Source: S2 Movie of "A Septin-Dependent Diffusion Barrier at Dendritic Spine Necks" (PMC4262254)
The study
The authors use cultured rat hippocampal neurons to examine where the septin cytoskeletal protein Sept7 sits in dendrites and spines (small protrusions carrying excitatory synapses), and whether its presence at the spine neck has any bearing on the movement of membrane molecules.

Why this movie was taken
It is an example of single particle tracking of AMPA-type glutamate receptors. Live neurons, 9 days in vitro, express soluble mRFP (red, fills the cell) and Sept7-GFP (green; overlap with red looks yellow-orange). Endogenous surface receptors containing GluA2 are labelled with antibody and quantum dots; the trajectories of several dots are drawn in cyan over the neuron image. Quantum dots blink, so tracks can have gaps. There is one image panel, at upper left; the rest of the frame is black. The caption places a Sept7-GFP positive spine in the centre of the image and a Sept7-GFP negative spine at the bottom. The methods give 1000 frames at 20 Hz (about 50 s), played in real time. Scale bar 5 µm.

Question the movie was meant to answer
How do individual GluA2-containing receptors move along the dendrite and in relation to spines with and without Sept7-GFP?

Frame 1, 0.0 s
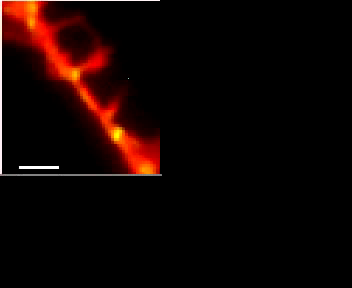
A stretch of dendrite from a young hippocampal neuron, filled with soluble mRFP, sends out side protrusions where excitatory synapses can form. AMPA receptors reach and leave such synapses partly by diffusing in the plasma membrane: in other work they wander quickly outside synapses and slow when scaffolds beneath the postsynaptic membrane hold them. To enter or leave a spine this way, a receptor must pass its neck. Septins, including Sept7, assemble into membrane-associated filaments, and the experiment asks whether Sept7 at the neck hinders that passage, by following single GluA2-containing receptors through their quantum dots.

Sept7-GFP is concentrated in discrete patches along the shaft. One sits where the central protrusion, several micrometres long, joins the dendrite. The shorter protrusion below has no comparable patch at its base; the brightest cluster lies in the shaft just beyond it, so this is probably the Sept7-negative spine. At nine days in vitro, both may still be immature.

Tracking has barely begun: a single point marks one receptor, lying beyond the visible tip of the lower protrusion. It may sit on a process too thin to show mRFP, or on an untransfected neighbour, since the antibody labels endogenous receptors. No mobility can be judged yet.

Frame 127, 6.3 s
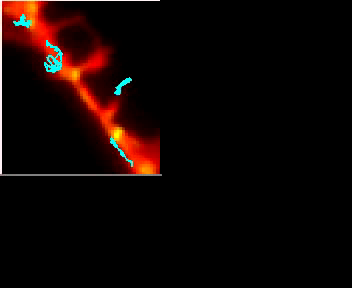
GluA2-containing receptors are now exploring the neuronal surface by what looks like lateral diffusion, at very uneven rates. The receptor beyond the lower protrusion stays nearly still for about 3 s, then travels roughly 2 µm toward the protrusion's tip within a second and lingers there. Its narrow, curved path lines up with the protrusion, favouring a thin, poorly filled extension of it, though a neighbour's process remains possible. The early pause could reflect temporary binding to a scaffold.

In the shaft, a second receptor pauses briefly, then sweeps along the dendrite and loops over about 2 µm, as expected if it roams freely around the shaft membrane. It stays short of the Sept7 patch at the central protrusion's base, so it has not tested that neck. A third, near the bottom, covers about 4 µm along the shaft to the edge of the brightest Sept7 cluster in 2 s or less, while one near the top explores a smaller area. No receptor has yet crossed a spine neck.

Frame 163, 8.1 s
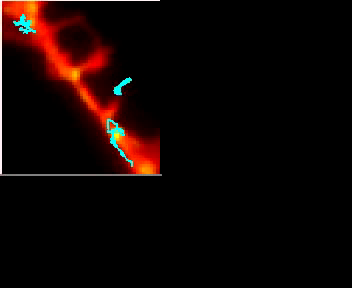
A GluA2-containing receptor now passes the brightest Sept7 cluster in the shaft, so this cluster does not stop movement along the dendrite. The receptor skirts or crosses it within about half a second, loops roughly 2 µm onward to the base of the lower protrusion, then returns to the cluster by 7.8 s without entering the protrusion. Probably the cluster covers only part of the shaft's circumference, leaving membrane to go around it; a flat projection cannot show which route the receptor took. The long straight strokes of the loop suggest large steps or brief blinks bridged by the tracking.

The receptor roaming the shaft extends its loops to within about 1 µm of the Sept7 patch at the central protrusion's base by 6.9 s, then turns back over explored membrane and steps about 1 µm up the shaft by 8.0 s. One reversal like this is expected of free diffusion, so it does not show that Sept7 turned the receptor back. Its whole track is gone at 8.1 s, most likely because the dot blinked or was lost; internalisation is not shown. That neck remains untested.

The top receptor widens its range slightly, while the one beyond the lower protrusion stays confined.

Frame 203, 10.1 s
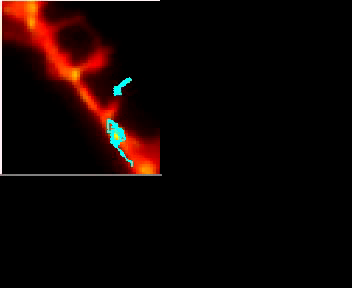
The GluA2-containing receptor near the brightest Sept7 cluster now stays local instead of travelling on along the shaft. For most of the 2 s it retraces a zone roughly 2 µm across, and its path closes around the cluster while leaving a small centre untouched. This fits membrane movement hindered over the cluster but open beside it, although so short a track could leave that gap by chance. Transient binding nearby, perhaps at a shaft synapse, could also hold it back. By 10.1 s it has again reached toward the base of the lower protrusion without entering, so a neck apparently lacking Sept7 has been approached but not crossed.

The top receptor makes a quick excursion of about 1 µm outward along the dim process between 8.8 and 9.1 s, then adds nothing, and its track is gone by 10.1 s, probably through blinking or loss of the dot. The receptor beyond the lower protrusion remains confined, widening its patch only slightly.

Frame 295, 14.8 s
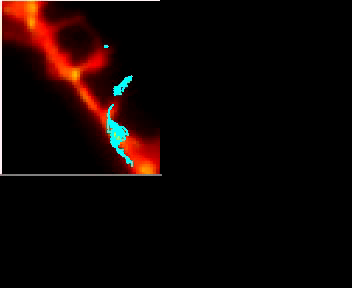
A GluA2-containing receptor now appears to enter the lower, apparently Sept7-negative protrusion and come back out. From the shaft beside the bright Sept7 cluster, it crosses the protrusion's base at about 11.0 s and advances nearly 2 µm along its near edge by 11.8 s. By 12.9 s its next fresh path loops around the far flank of the cluster, so it has probably returned. Path farther down the shaft grows at the same moments, so at least one other receptor is active there. Such a quick round trip fits free diffusion through an open neck without stable capture at a synapse, but one visit cannot show that lacking Sept7 made it possible.

The path then fills much of the untouched centre over the cluster at 13.7 s, weakening my earlier suggestion that membrane movement is hindered there.

At 14.4 s another receptor is first detected near the tip of the central protrusion, beyond its Sept7-marked base. How it got there was not seen. The receptor beyond the lower protrusion remains confined.

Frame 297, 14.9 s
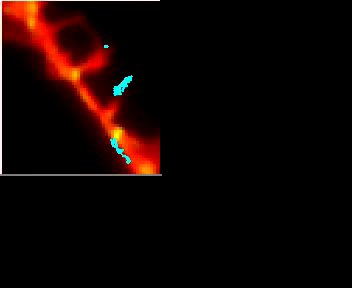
Two separate trajectories of GluA2-containing receptors overlapped around the brightest Sept7 cluster. The track that looped over the cluster and into the lower protrusion vanishes within about 0.1 s. A distinct one remains, running a few micrometres along the shaft from the cluster's edge. The abrupt loss most likely reflects a blinking or lost dot; it does not show that the receptor left the surface. The survivor had been growing while the first still moved over the cluster, so it is most simply a second receptor, not the same dot picked up again.

The late filling over the cluster disappears together with the branch into the protrusion. That supports a return to the shaft by the receptor that entered, unless two overlapping tracks were lost at once.

The surviving path hugs one side of the shaft and only touches the cluster's edge, too little to show a barrier. The receptors beyond the lower protrusion and near the central protrusion's tip add no visible path.

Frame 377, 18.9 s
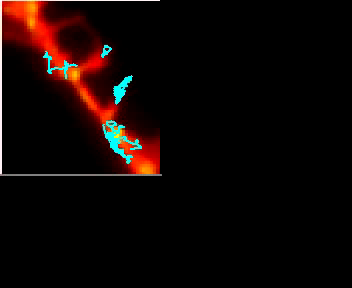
A GluA2-containing receptor now reaches the Sept7-marked base of the central protrusion, the first approach to this neck. Two receptors are active in the shaft here. One, detected at 15.2 s at the far edge of the shaft, stays within about 1 µm for over 2 s, then moves nearly 2 µm along the shaft between 17.6 and 18.1 s and turns toward the neck. The other is first seen beside the Sept7 patch at 17.4 s and ranges about 2 µm across the shaft. Both paths lengthen at the same moment, which argues against one dot bridged across blinks. At 18.8 s the two paths join and a stroke touches the base; either receptor could have made it. None crosses, but so brief a contact cannot show a barrier.

The receptor near that protrusion's tip explores only about 1.5 µm in 4 s, slower than those in the shaft, probably through transient binding or the confined membrane there.

Beyond the lower protrusion, the confined receptor extends by about 16 s to its visible tip, strengthening the case for a continuous process. Around the brightest cluster, receptors again pass over or beside it, loop at the lower protrusion's base and stray across the shaft, so it hinders movement only partly, if at all.

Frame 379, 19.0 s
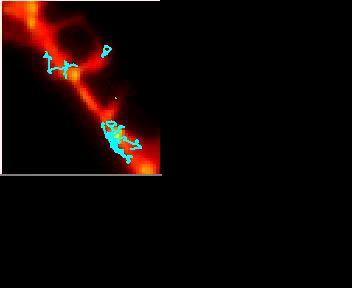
The GluA2-containing receptor beyond the lower protrusion probably has not gone anywhere: its long track ends within about 0.1 s, and a fresh single point starts inside the area it had been exploring, close to the protrusion's tip. The simplest reading is that the quantum dot blinked and tracking restarted on the same receptor, although a second labelled receptor nearby could give the same picture. Neither internalisation nor escape is shown. Over nearly 19 s, the completed track reached the tip but never the shaft, which fits confinement by a narrow process, with intermittent binding possibly adding to it.

With the path cleared, faint mRFP can be seen running from the tip under and past the new point. This further supports a thin extension of this dendrite over a neighbour's process.

The receptors beside the Sept7-marked neck and near the central protrusion's tip add no clear path, so that neck remains uncrossed.

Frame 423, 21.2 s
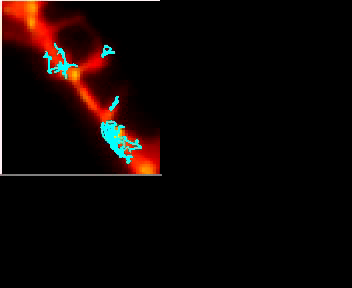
A GluA2-containing receptor now travels down the lower, apparently Sept7-negative protrusion from near its tip. It covers roughly 1 µm by 19.4 s, slows until 20.1 s, then steps closer to the base by 20.5 s, nearly 2 µm in all, and largely retraces that path. The straight, narrow track fits diffusion confined by a thin protrusion, with perhaps brief binding during the pauses. If this is the receptor tracked earlier, its confinement beyond the tip was temporary. It remains short of the shaft, so exit is not shown.

Two receptors move near the Sept7-marked base of the central protrusion. One makes an excursion of about 2.5 µm along the shaft, away from the patch, between 19.7 and 20.1 s, while the other adds path beside the patch. Neither enters the neck. Mobility there is clearly high, but two receptors staying outside cannot establish a barrier. The one near that protrusion's tip barely extends its range.

Around the brightest cluster, two receptors also move at once from 19.0 to 19.4 s: one slides down the shaft's outer edge while the other comes about 1.5 µm back across the shaft. Both then mostly refill explored membrane, which fits loose local retention interrupted by quick travel.

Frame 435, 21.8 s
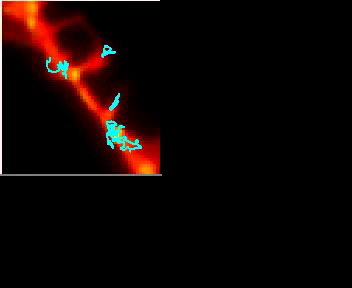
GluA2-containing receptors were sharing the same membrane near both Sept7 patches, as the abrupt loss of overlapping tracks now shows. Beside the brightest cluster, the dense track hugging one shaft edge for about 4 µm ends by 21.2 s. A distinct, sparser one remains, passing over the cluster's flank and across the shaft. The lost receptor had therefore combined local retracing with several micrometres of travel.

Near the Sept7-marked base of the central protrusion, a receptor adds a loop along the shaft, away from the neck, before its track disappears by 21.7 s. The stroke touching the base goes with it, together with path at the far shaft edge, so the receptor that touched the base had probably come from across the shaft. The remaining receptor sweeps from beside the patch to that far edge at 21.5 s and stays short of the neck. Blinking or dot loss probably explains both disappearances, and no crossing is shown.

In the lower protrusion, the receptor steps slightly back toward the tip by 21.3 s, as expected of back-and-forth diffusion in a narrow process.

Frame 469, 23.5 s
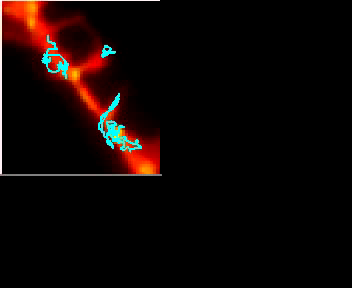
A GluA2-containing receptor now very probably crosses the base of the lower, apparently Sept7-negative protrusion, most likely outward. First a receptor in the shaft travels about 3 µm from beside the brightest cluster to that base between 22.1 and 22.7 s and halts there by 23.0 s. At 23.1 s its path and the track in the protrusion join within about 0.1 s, and new path then runs on along the shaft edge, away from the protrusion, until 23.4 s. That order favours the protrusion's own receptor slipping out into the shaft, although the waiting shaft receptor may have probed the opening too. Either direction fits lateral diffusion through an open neck, as in the probable visit around 12 s.

Near the Sept7-marked neck, two shaft receptors can be told apart because both paths lengthen at once. One lingers at the far shaft edge until 22.7 s, then sweeps about 2 µm back to beside the patch by 22.9 s. The other, first detected farther up the dendrite at 21.9 s, comes down to that far edge and settles in a compact patch, suggesting a brief local hold. No path enters that neck; one contrast between two protrusions cannot attribute this to Sept7.

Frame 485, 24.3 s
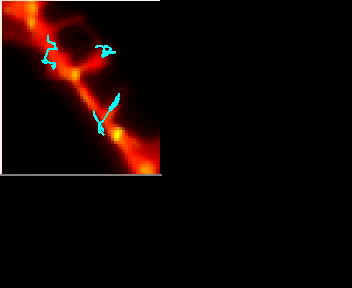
The GluA2-containing receptor from the lower, apparently Sept7-negative protrusion has left it and is now diffusing in the shaft membrane. Loss of the dense track around the bright cluster leaves one thin strand running from the protrusion through its base to the shaft edge. That receptor lingers there, then moves about 1 µm up the shaft from 23.8 s and keeps going. A single outward crossing fits an open neck, barring mislinking of two blinking dots, but does not show that absent Sept7 made it possible. At 24.1 and 24.2 s path also grows the other way along the shaft edge, over 2 µm from the first receptor, so a second receptor is probably on the same strand.

Upstream of the Sept7-marked neck, an overlapping track vanishes by 23.5 s, and the receptor from farther up the dendrite stops about 2 µm short, so it does not test that neck.

Near the central protrusion's tip, the long-confined receptor makes a quick excursion of about 1 µm by 23.8 s toward the dim neighbouring process. Its earlier confinement was therefore at least partly reversible, as weak or transient binding would predict.

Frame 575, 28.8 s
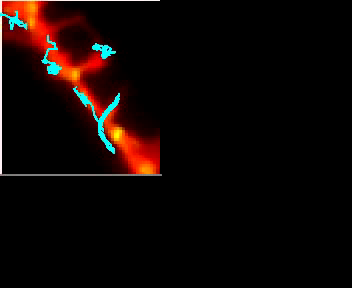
The GluA2-containing receptor that left the lower, apparently Sept7-negative protrusion keeps moving up the shaft, about 2 µm farther by 25.1 s, then lingers, ending about 1 µm short of the Sept7 patch by 27.3 s. Its link to the junction stays thin, implying one passage.

Meanwhile the strand through the base thickens to a dense band, and its far end extends about 2 µm past the bright cluster by 26.1 s. At several moments the band grows near the base and some 4 µm away along the shaft at once, too far for one receptor to cover in 0.1 s. At least two more receptors therefore probably share this route, and repeated shuttling by one is not shown. The band is also smooth, narrow and runs just outside the mRFP-filled shaft, so a neighbour's thin process crossing here is possible.

Upstream of the Sept7 patch, a receptor spends over 4 s in a zone about 1.5 µm across, suggesting transient binding. From 26.4 s another is tracked near the top, within about 3 µm. The receptor near the central protrusion's tip refills its range and lingers where its excursion ended. No path crosses the Sept7-marked neck.

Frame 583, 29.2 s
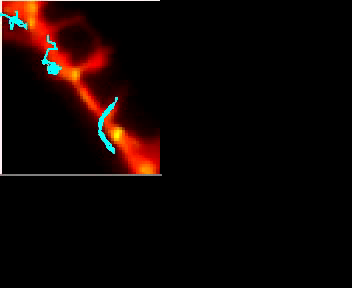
At least two GluA2-containing receptors used the base of the lower, apparently Sept7-negative protrusion. By 28.8 s the outermost stretch of path near that protrusion's tip and the whole branch leading up the shaft vanish together, most simply as one trajectory. One receptor therefore probably left the protrusion, moved up the shaft and lingered. The dense band through the base survives, reaching both protrusion and shaft, so it belongs to at least one other receptor. It adds nothing obvious now.

With the path gone, the shaft between the protrusions shows a faint elongated Sept7-GFP accumulation beside where the first receptor lingered. Sept7 might slow it there, but so might a scaffold.

The receptor near the central protrusion's tip probes slightly outward by 29.0 s, then its track ends by 29.1 s, probably through blinking or dot loss. In over 14 s it ranged across about 3 µm of the outer protrusion but stayed more than 3 µm from the Sept7 patch, so it never tested that neck and its staying needs no barrier to explain it.

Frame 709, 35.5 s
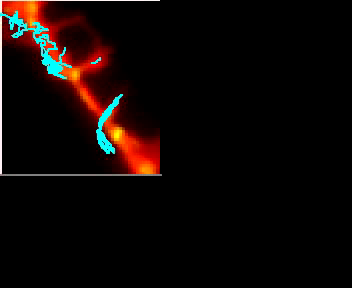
GluA2-containing receptors continue to use the route past the lower, apparently Sept7-negative protrusion, probably two at a time. From 30.4 s one advances about 2 µm from near the base along the shaft's outer edge by 31.5 s, while path near the protrusion's tip grows at the same moments, over 5 µm away. Path thickens in the protrusion around 32 s and extends about half a micrometre beyond its previous tip-side end by 35.2 s. One receptor shuttling through the base is therefore not shown, although exchange remains possible.

Near the top, a long-localised receptor spreads into the shaft from 32.4 s, passes the end of the upper Sept7 patch and travels about 2 µm downstream by 34.5 s, where its path merges with another. This looks like release from transient binding.

Path also presses toward the Sept7-marked neck, to within about 1 µm of the patch at 33.3 s and about half a micrometre at 34.9 s, without entering. A receptor is first detected inside the central protrusion at 34.6 s, more than 2 µm beyond the patch. Shaft path in front of the neck keeps growing while this inner track does, so a shaft receptor crossing during a blink is unlikely; a newly detected or reappearing dot inside is simpler.

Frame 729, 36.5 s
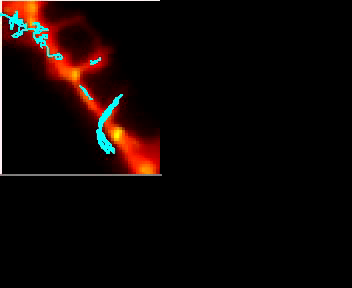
A GluA2-containing receptor in the shaft is now moving on the far side of the Sept7 patch at the central protrusion's base. It is first detected there at 35.5 s, less than 1 µm from the patch, barely moves until 35.8 s, then travels about 2 µm down the dendrite by 36.1 s and partly retraces its path. This uneven pace fits diffusion interrupted by brief binding, but whether it passed the patch was not seen.

Upstream, the dense track, including the branches pressing toward the neck, vanishes by 36.4 s, probably through blinking or dot loss. Path was still growing in that branched area until about 36 s, so its receptor had apparently stayed in the shaft. The surviving track shows the receptor released near the top advancing to a small loop about 2 µm short of the patch.

The central protrusion's receptor has explored about 1.5 µm, coming no closer than nearly 2 µm to the patch, so it has not tested the neck. The lower band adds nothing clear.

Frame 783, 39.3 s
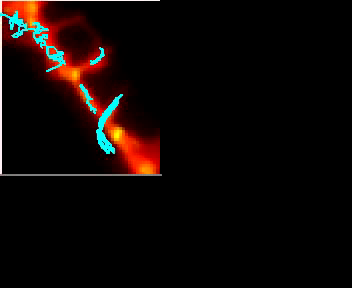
GluA2-containing receptors on both sides of the Sept7 patch at the central protrusion's base keep diffusing along the shaft, and neither crosses it. The upstream receptor advances to within about 1 µm of the patch by 36.7 s, turns back and loops upstream by 38.4 s, then cuts about 2 µm across the shaft in one stroke at 39.1 s, a large step or a bridged blink. Such reversals are expected of a random walk, so this one does not show that Sept7 turned it back. The downstream receptor retraces its path to its starting end by 37.5 s, then moves about 1.5 µm beyond its earlier range by 39.1 s, stopping short of the lower protrusion's base.

Inside the central protrusion, a receptor stays local until 37.1 s, then travels just over 1 µm outward by 37.7 s, following the bend toward the dim process. It resembles the excursion near 24 s, so it may be the same receptor detected again. This receptor is clearly mobile, but it moved away from the neck and did not test it. The lower band only retraces known membrane.

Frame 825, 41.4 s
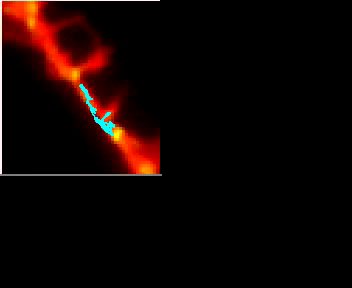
A GluA2-containing receptor now appears to enter the lower, apparently Sept7-negative protrusion from the shaft. Between 40.7 and 40.9 s a new path grows from the shaft edge across the base and about 1 µm into the protrusion, as expected if that neck is open. Which receptor made it is unclear, because several converge here. One, released from its pause upstream, runs just over 1 µm down the dendrite to the junction at 39.5 s. Another is first detected at the same moment nearly 2 µm away, near the bright Sept7 cluster, and loops at its near edge by 40.3 s. Cluster-side path keeps thickening to 41.4 s.

The older band loses part of its width at 39.4 s and disappears by 40.7 s, so it pooled at least two trajectories, each apparently spanning protrusion and shaft. Both followed the same smooth curve just outside the mRFP-filled shaft, so a neighbour's thin process regains weight, and exchange along that band is less certain.

The central protrusion's receptor steps slightly outward by 41.1 s, then is lost. The upstream tracks are also gone, leaving the Sept7-marked neck uncrossed.

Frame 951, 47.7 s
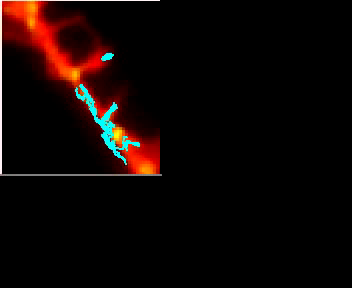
GluA2-containing receptors keep exploring the shaft and the lower, apparently Sept7-negative protrusion, at least three of them at once. The branch into that protrusion lengthens by 41.7 s and again by 45.1 s, to nearly 2 µm beyond the base, and broadens into a band. It grows at the same moments as path beside the brightest cluster, over 3 µm away, so a separate receptor is probably moving back and forth within the protrusion; repeated passes through the base are not shown.

Another receptor runs along the outer flank of that cluster, then over 2 µm farther down the shaft between 43.1 and 43.7 s. By 47.1 s a further stretch crosses the shaft just beyond the cluster. Its centre stays untouched, so receptors probably pass around it, though avoidance is not proven.

A third receptor works about 4 µm up the shaft between 42.1 and 46.1 s and closes a loop about 1 µm short of the Sept7 patch without entering the neck. Inside the central protrusion, a receptor is detected by 41.9 s, probably the lost dot reappearing. It spreads over about 1.5 µm by 43.5 s, then adds little, fitting transient binding or confinement well away from the neck.

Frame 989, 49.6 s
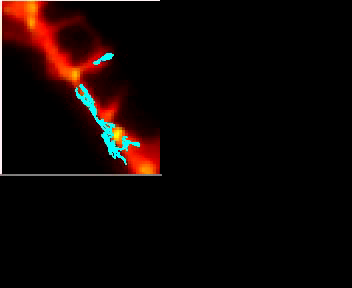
The GluA2-containing receptor exploring the lower, apparently Sept7-negative protrusion had its own trajectory: its whole branch vanishes by 47.8 s, probably through blinking or dot loss, while the shaft path remains. The lost track met the protrusion's base and the shaft edge, but how far it continued into the shaft is hidden by overlap.

Inside the central protrusion, the long-localised receptor steps about 1 µm toward the Sept7-marked neck between 48.6 and 48.9 s, then stops about 2 µm short of the patch. Release from a weak hold would explain this; it has not reached the neck, so no barrier is tested.

Shaft receptors refill membrane upstream by 48.7 s, then probe slightly outward past the brightest cluster by 49.4 s, leaving its centre untouched. As recording nears its end, no path has visibly crossed the Sept7-marked neck, but approaches were too few to attribute this to Sept7.

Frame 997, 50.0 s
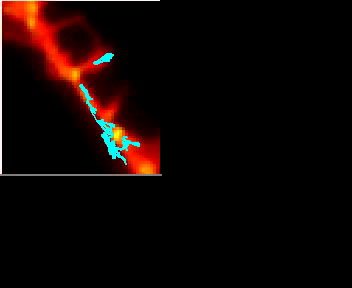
At least two GluA2-containing receptors had been sharing the shaft between the two protrusions. The looping track just short of the Sept7-marked neck disappears by 49.6 s, probably because its dot blinked or was lost, and it never entered that neck. The surviving track runs from near the patch through a single thin strand to dense path around the brightest cluster. This is probably the receptor first detected at 35.5 s: it explored the shaft, moved downstream about once, then lingered around the cluster, which fits free diffusion followed by loose local retention, although another receptor's path near the cluster may be included.

Inside the central protrusion, the receptor fills in the stretch between its old zone and its recent step without getting closer to the neck, so it appears to move back and forth rather than head outward.

The recording ends with receptors mobile along the shaft, the lower protrusion's base probably crossed, and the Sept7-marked neck never visibly crossed. That contrast is compatible with a Sept7 barrier but, from so few receptors and approaches, does not establish one.

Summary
GluA2-containing AMPA receptors diffuse in the dendrite's plasma membrane, alternating fast travel with pauses that probably reflect transient binding. They roamed the shaft over several micrometres, past or over the brightest Sept7 cluster (from about 7 s). One receptor probably entered the lower, apparently Sept7-negative protrusion at 11 s and was back by 13 s. Another stayed beyond that protrusion for most of 19 s; then one moved down it and out into the shaft at 23 s. A new path crossed the base inward at 40.7–40.9 s. A dense band joined protrusion and shaft at 25–40 s, but at least two receptors shared it and a neighbour's thin process could carry them. In the central protrusion, receptors detected at 14.4–29, 34.6–41 and 42–50 s each covered about 3 µm of its outer part, staying nearly 2 µm or more from the Sept7 patch. Shaft receptors approached its Sept7-marked neck, touching the base at 18.8 s and coming within half a micrometre at 34.9 s, but none visibly entered. Overlapping tracks and lost dots leave many identities uncertain. The neuron is a single still image behind the tracks, so Sept7 dynamics cannot be judged.

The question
The movie answers this partly. It shows clearly that receptors move unevenly along the shaft, mixing travel with local retention (23.5, 36.5 and 50.0 s). Paths cross the base of the lower, apparently Sept7-negative protrusion (23.5 and 41.4 s), so exchange there is probable. Around the Sept7-positive spine, receptors moved on both sides of the neck without a visible crossing: outside it at 23.5 and 36.5 s, inside at 23.5, 36.5 and 50.0 s. That fits a Sept7 barrier, but no receptor inside came near enough to test the neck, approaches from the shaft were few, and the two protrusions differ in shape. In the paper's companion bleaching movie, a different membrane protein regained roughly two thirds of its signal in a Sept7-positive spine within about 25 s, so such necks need not be sealed. Probe size matters too: in other work, AMPA receptors carrying large quantum dots stayed mostly extrasynaptic, while smaller probes mostly reached synapses (PMC5779237). The movie therefore cannot establish Sept7 as the cause.

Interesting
1. No track visibly continues along the shaft past the Sept7 patch at the central protrusion's base, although tracks end or begin within about 1 µm on either side (36.5 and 50.0 s). Sept7 might hinder travel along the shaft too. Low confidence; chance could explain it. Test: count shaft crossings at many patches, with and without Sept7 knockdown.

2. The smooth, narrow band at 36.5 s runs up to about 1 µm outside the mRFP-filled shaft, and two receptors followed the same curve. It could be a neighbour's thin process, which would weaken the exchange result. Moderate confidence that the route is unusual, low confidence in its identity. Test: label membranes and axons, and align channels with fiducial beads.

3. Receptors lingered around the brightest Sept7 cluster; paths overran much of it by 23.5 s, but later ones mostly surrounded it (50.0 s). A nearby shaft synapse might retain them, while Sept7 may obstruct movement slightly. Low to moderate confidence. Test: label PSD-95 or Homer, then compare dwell times and diffusion with and without Sept7.

